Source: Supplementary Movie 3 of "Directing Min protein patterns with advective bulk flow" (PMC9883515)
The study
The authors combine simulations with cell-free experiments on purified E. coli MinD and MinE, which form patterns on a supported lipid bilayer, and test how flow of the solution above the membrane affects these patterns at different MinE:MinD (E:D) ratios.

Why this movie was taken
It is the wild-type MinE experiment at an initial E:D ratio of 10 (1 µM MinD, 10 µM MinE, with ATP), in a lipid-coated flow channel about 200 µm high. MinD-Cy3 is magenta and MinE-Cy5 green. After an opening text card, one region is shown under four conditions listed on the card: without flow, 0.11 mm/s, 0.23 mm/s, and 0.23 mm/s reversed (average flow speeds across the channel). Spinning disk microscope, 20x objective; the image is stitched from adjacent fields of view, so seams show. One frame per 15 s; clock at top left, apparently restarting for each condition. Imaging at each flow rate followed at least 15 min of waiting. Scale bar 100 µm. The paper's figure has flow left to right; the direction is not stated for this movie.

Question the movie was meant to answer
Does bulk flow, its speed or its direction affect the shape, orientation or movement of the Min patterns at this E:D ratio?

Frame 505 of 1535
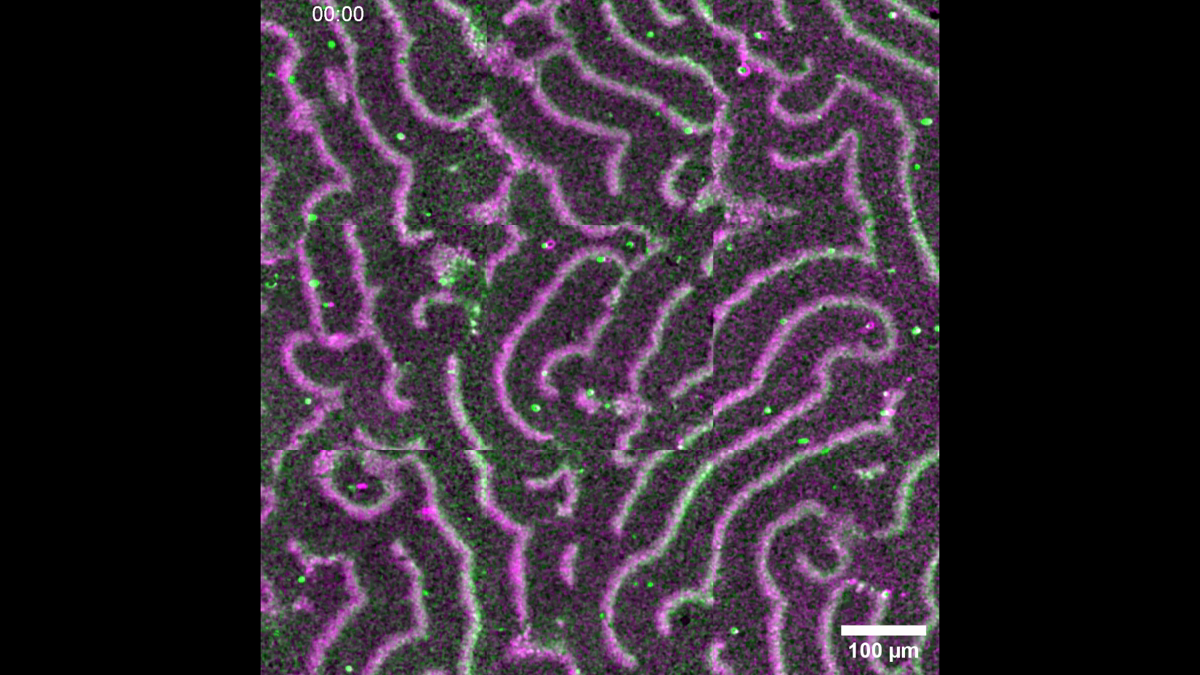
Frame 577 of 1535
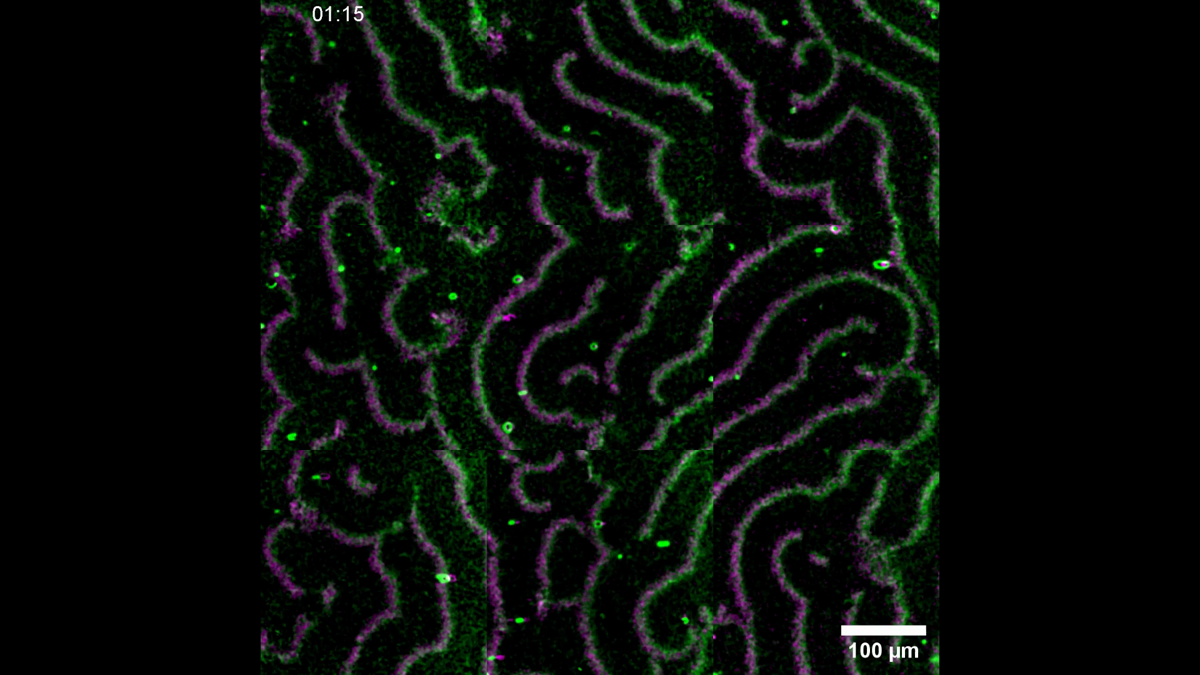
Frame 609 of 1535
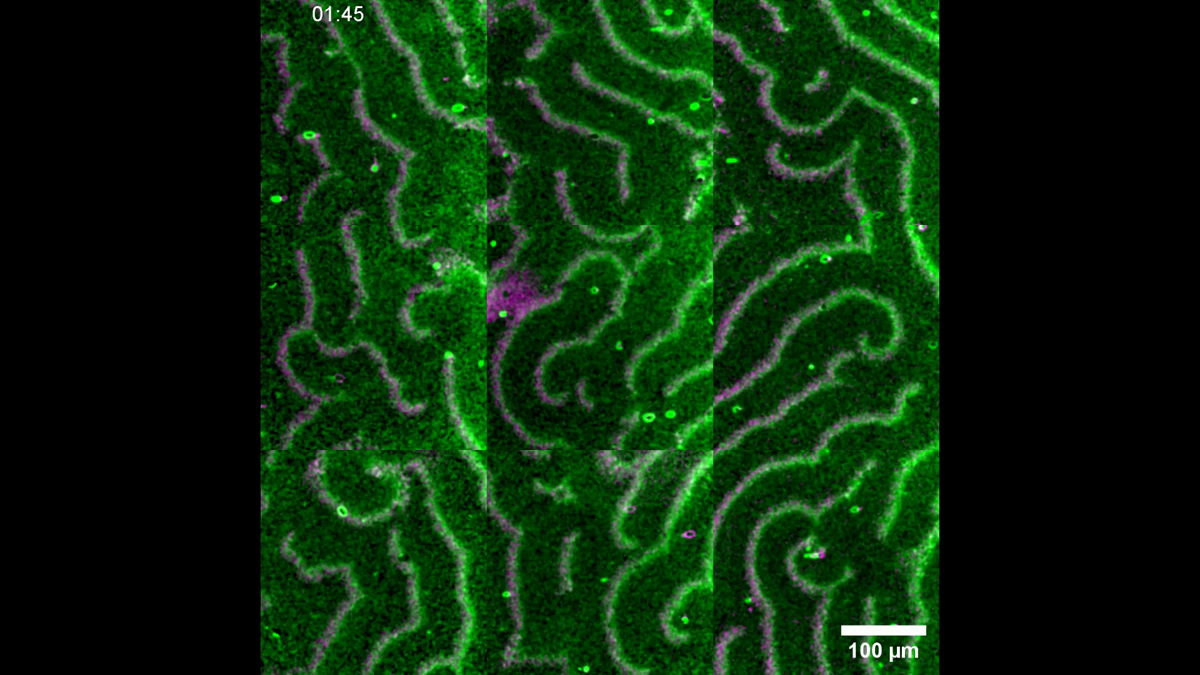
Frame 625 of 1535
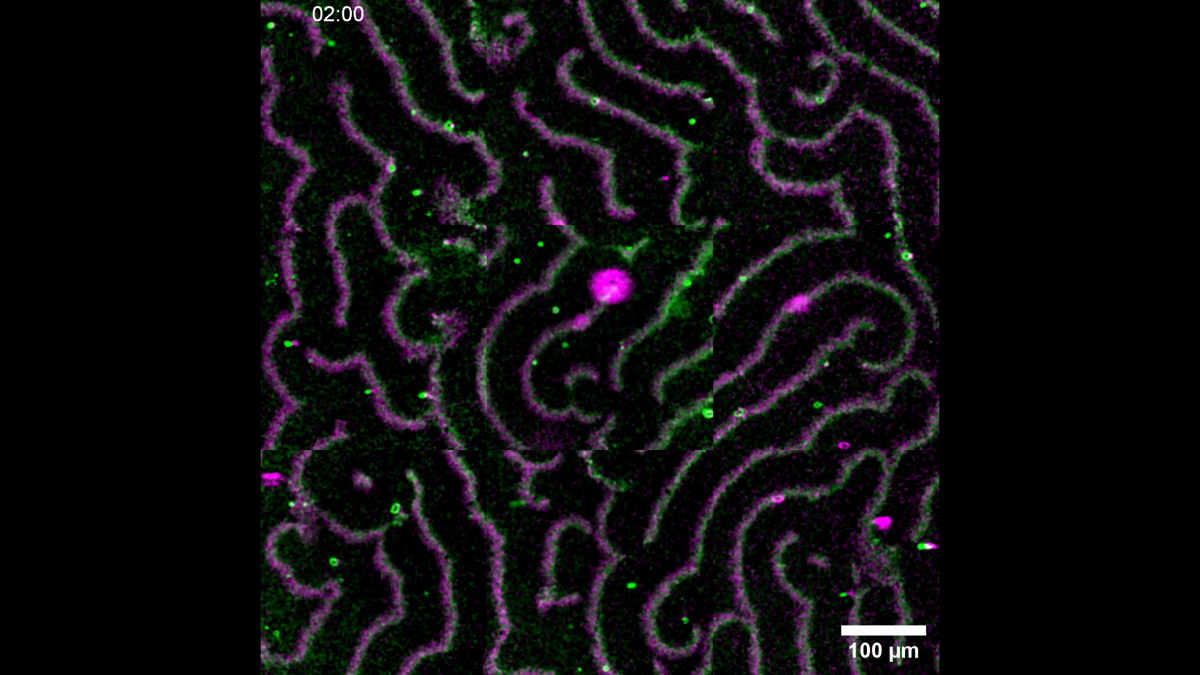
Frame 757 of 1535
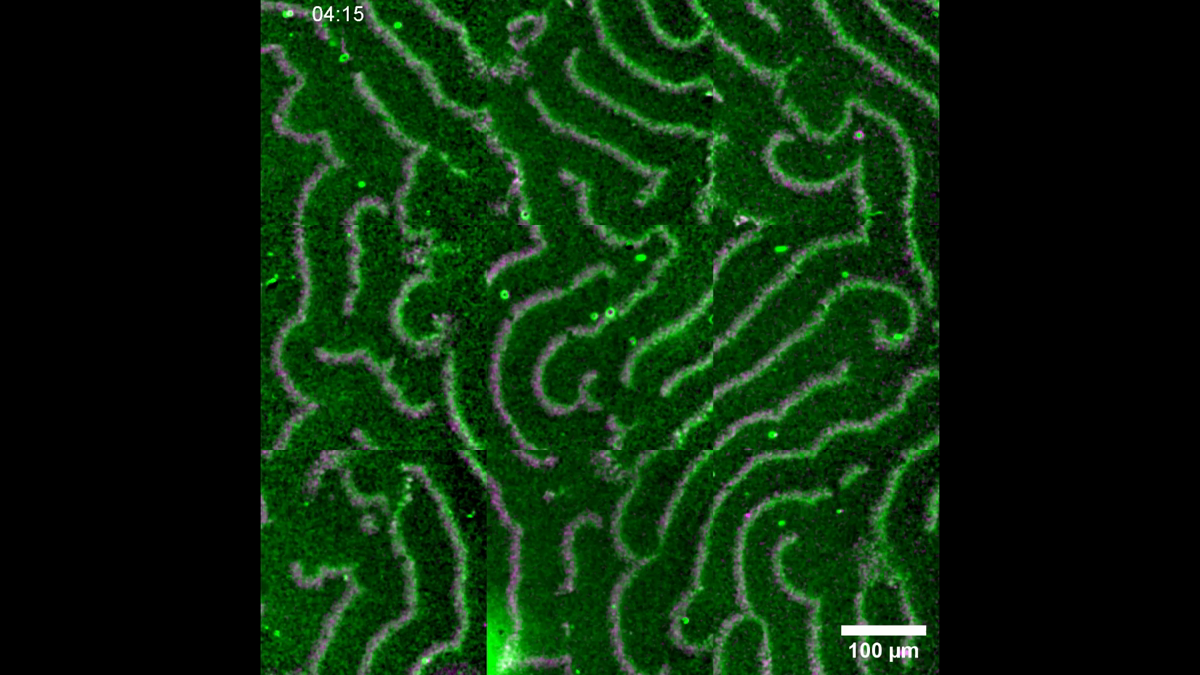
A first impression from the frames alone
MinD/MinE fronts run against the liquid, and the heading turns round when flow is reversed. Seen: without flow, spirals and bands travel in all directions. At 0.11 mm/s and 0.23 mm/s most fronts shift upstream. After reversal they shift toward the new upstream side, about 17–20 µm per 15 s, and MinE lies on the opposite edge of the bands. A fixed channel offset or membrane tilt could not produce that flip. Established: dissolved protein is carried far more than membrane-bound protein. Inference: MinD-ATP may arrive preferentially on the upstream side, or released reactive MinE may be swept downstream and inhibit binding there. The heading is counter-intuitive and the mechanism is open.

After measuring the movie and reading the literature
Min waves run against the liquid flow
In one filmed region with ten times more MinE than MinD, 91-96% of tracked wave steps went against the overlying liquid and the heading turned round with the flow; this is real, and it is a main result the authors already published.

The mechanism cannot be tested here: no movie measures protein in solution, and no experiment blocks MinE transport at E:D 10. What can be tested is direction, and the observation holds.

In the one region filmed, bands moved upstream in 57 of 57 flow intervals. By tracked steps this is 24,476 of 26,809 at 0.11 mm/s, 26,172 of 27,338 at 0.23 mm/s, and 25,578 of 27,142 after reversal. The cards give the flow directions (supplied sheet). Mean velocity along the channel went from +0.26 without flow to -0.76, -0.90 and +0.89 µm/s. Bands advance about 18 µm per 15 s, 0.3 of their spacing. Aliasing is thus unlikely, and the authors' later wild-type repeats support 15 s sampling.

Some results go the other way. Without flow 65% of steps already went right. Under flow 4-9% of accepted steps went downstream; many are tracking errors, but at 0.11 mm/s some may be real. The authors' own histogram shows a small downstream lobe. Reversal was done once.

MinE does change sides after reversal, because it rides at the rear of a moving band. It lies behind MinD in 94-98% of steps in every block, including without flow, by 2.2-2.9 µm for upstream-leaning bands. It confirms heading and excludes misregistration, but is not evidence that flow carries MinE.

At E:D 2 the same tracker finds over 99% of across-flow steps going downstream. The mutant movie is not counted because the authors withdrew it. Simulation Movie 1 moves left in 735 of 735 tests; Movie 2 was inconclusive.

The interpretation is half right. Extra MinD on the upstream side is the paper's own mechanism. Downstream-swept reactive MinE is the hypothesis it attributes to Vecchiarelli et al.; simulations without MinE advection still give upstream waves. This is model evidence only.

The finding is not new. The nearest paper is the source. Upstream waves at E:D 10 are in the abstract, Fig. 2A and S26; reversal is in the text and Fig. S17, citing this movie; speed and wavelength are in Fig. 4F, S18 and S19. Left over is a MinE lag that hardly changes with flow, from contrast-scaled video. I score it low.

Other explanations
1. Reactive MinE swept downstream, attributed by the paper to Vecchiarelli et al. (about 12%). For: plausible, and MinE is on the downstream side. Against: MinE trails by a similar distance with no flow, and simulations without MinE advection still go upstream. Not excluded by direct experiment.
2. Sampling alias, with bands really going downstream (about 2%). For: 15 s sampling misled the authors for the mutant. Against: steps are about 0.3 of a spacing, the opposite reading needs about 2.7-3.3 µm/s, MinE stays at the rear in 94% or more of steps in every block (tracked with the same reading), and the authors' faster wild-type repeats.
3. Channel misregistration, tilt or stitching (under 1%). Against: heading and MinE side flip with flow, fixed offset about 0.2 µm, all 27 tile-blocks agree.
4. Drift with time or the starting bias (about 3%). For: 65% rightward without flow, and conditions were sequential with one reversal only. Against: the heading goes right, left, left, right in step with the cards.
5. Another flow effect, e.g. replenishment of ATP or bulk protein (about 7%). Untested.

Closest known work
PMC9883515 (opened; source and nearest known): same movie, same upstream heading and reversal, same analysis type, and a mechanism. Left as new: only the per-band MinE lag numbers.
PMC11297173 (opened; 2024 addendum): faster wild-type repeats including 10 µM MinE, 15 s judged adequate for wild type; mutant data withdrawn. Differs in being new recordings without the reversal.
Vecchiarelli et al., reference 23 of the paper (not opened; one guessed id was not in the open collection): according to the source paper it saw upstream waves under fast flow and proposed reactive MinE transport.
PMC5874059 (abstract only): waves in Dictyostelium under flow; different system, parallel wave speed rises with flow.

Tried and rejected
- A pooled regression split the MinE offset under flow into a downstream camera-fixed part (1.4-1.6 µm) and a trailing part (1.0-1.8 µm), as if MinE were swept downstream. Set aside because heading and flow are nearly collinear and the fit leans on mistracked steps; binning by heading shows a 2.2-2.9 µm lag for 0-90 degrees. Bins beyond 120 degrees do show smaller or negative lags (+0.89 to -2.23 µm), on few, noisy points.
- Downstream-going bands with MinE on the leading edge: mostly scattered, poorer matches; at 0.11 mm/s not fully explained.
- Faster waves under flow (1.05 to about 1.16-1.19 µm/s) are already in Fig. 4F/S18, although the SI text says speed falls on average.
- Longer spacing under flow: already in Fig. S19.
- First simulation tracking failed because motion per frame is subpixel; repeated with longer lags in a check.

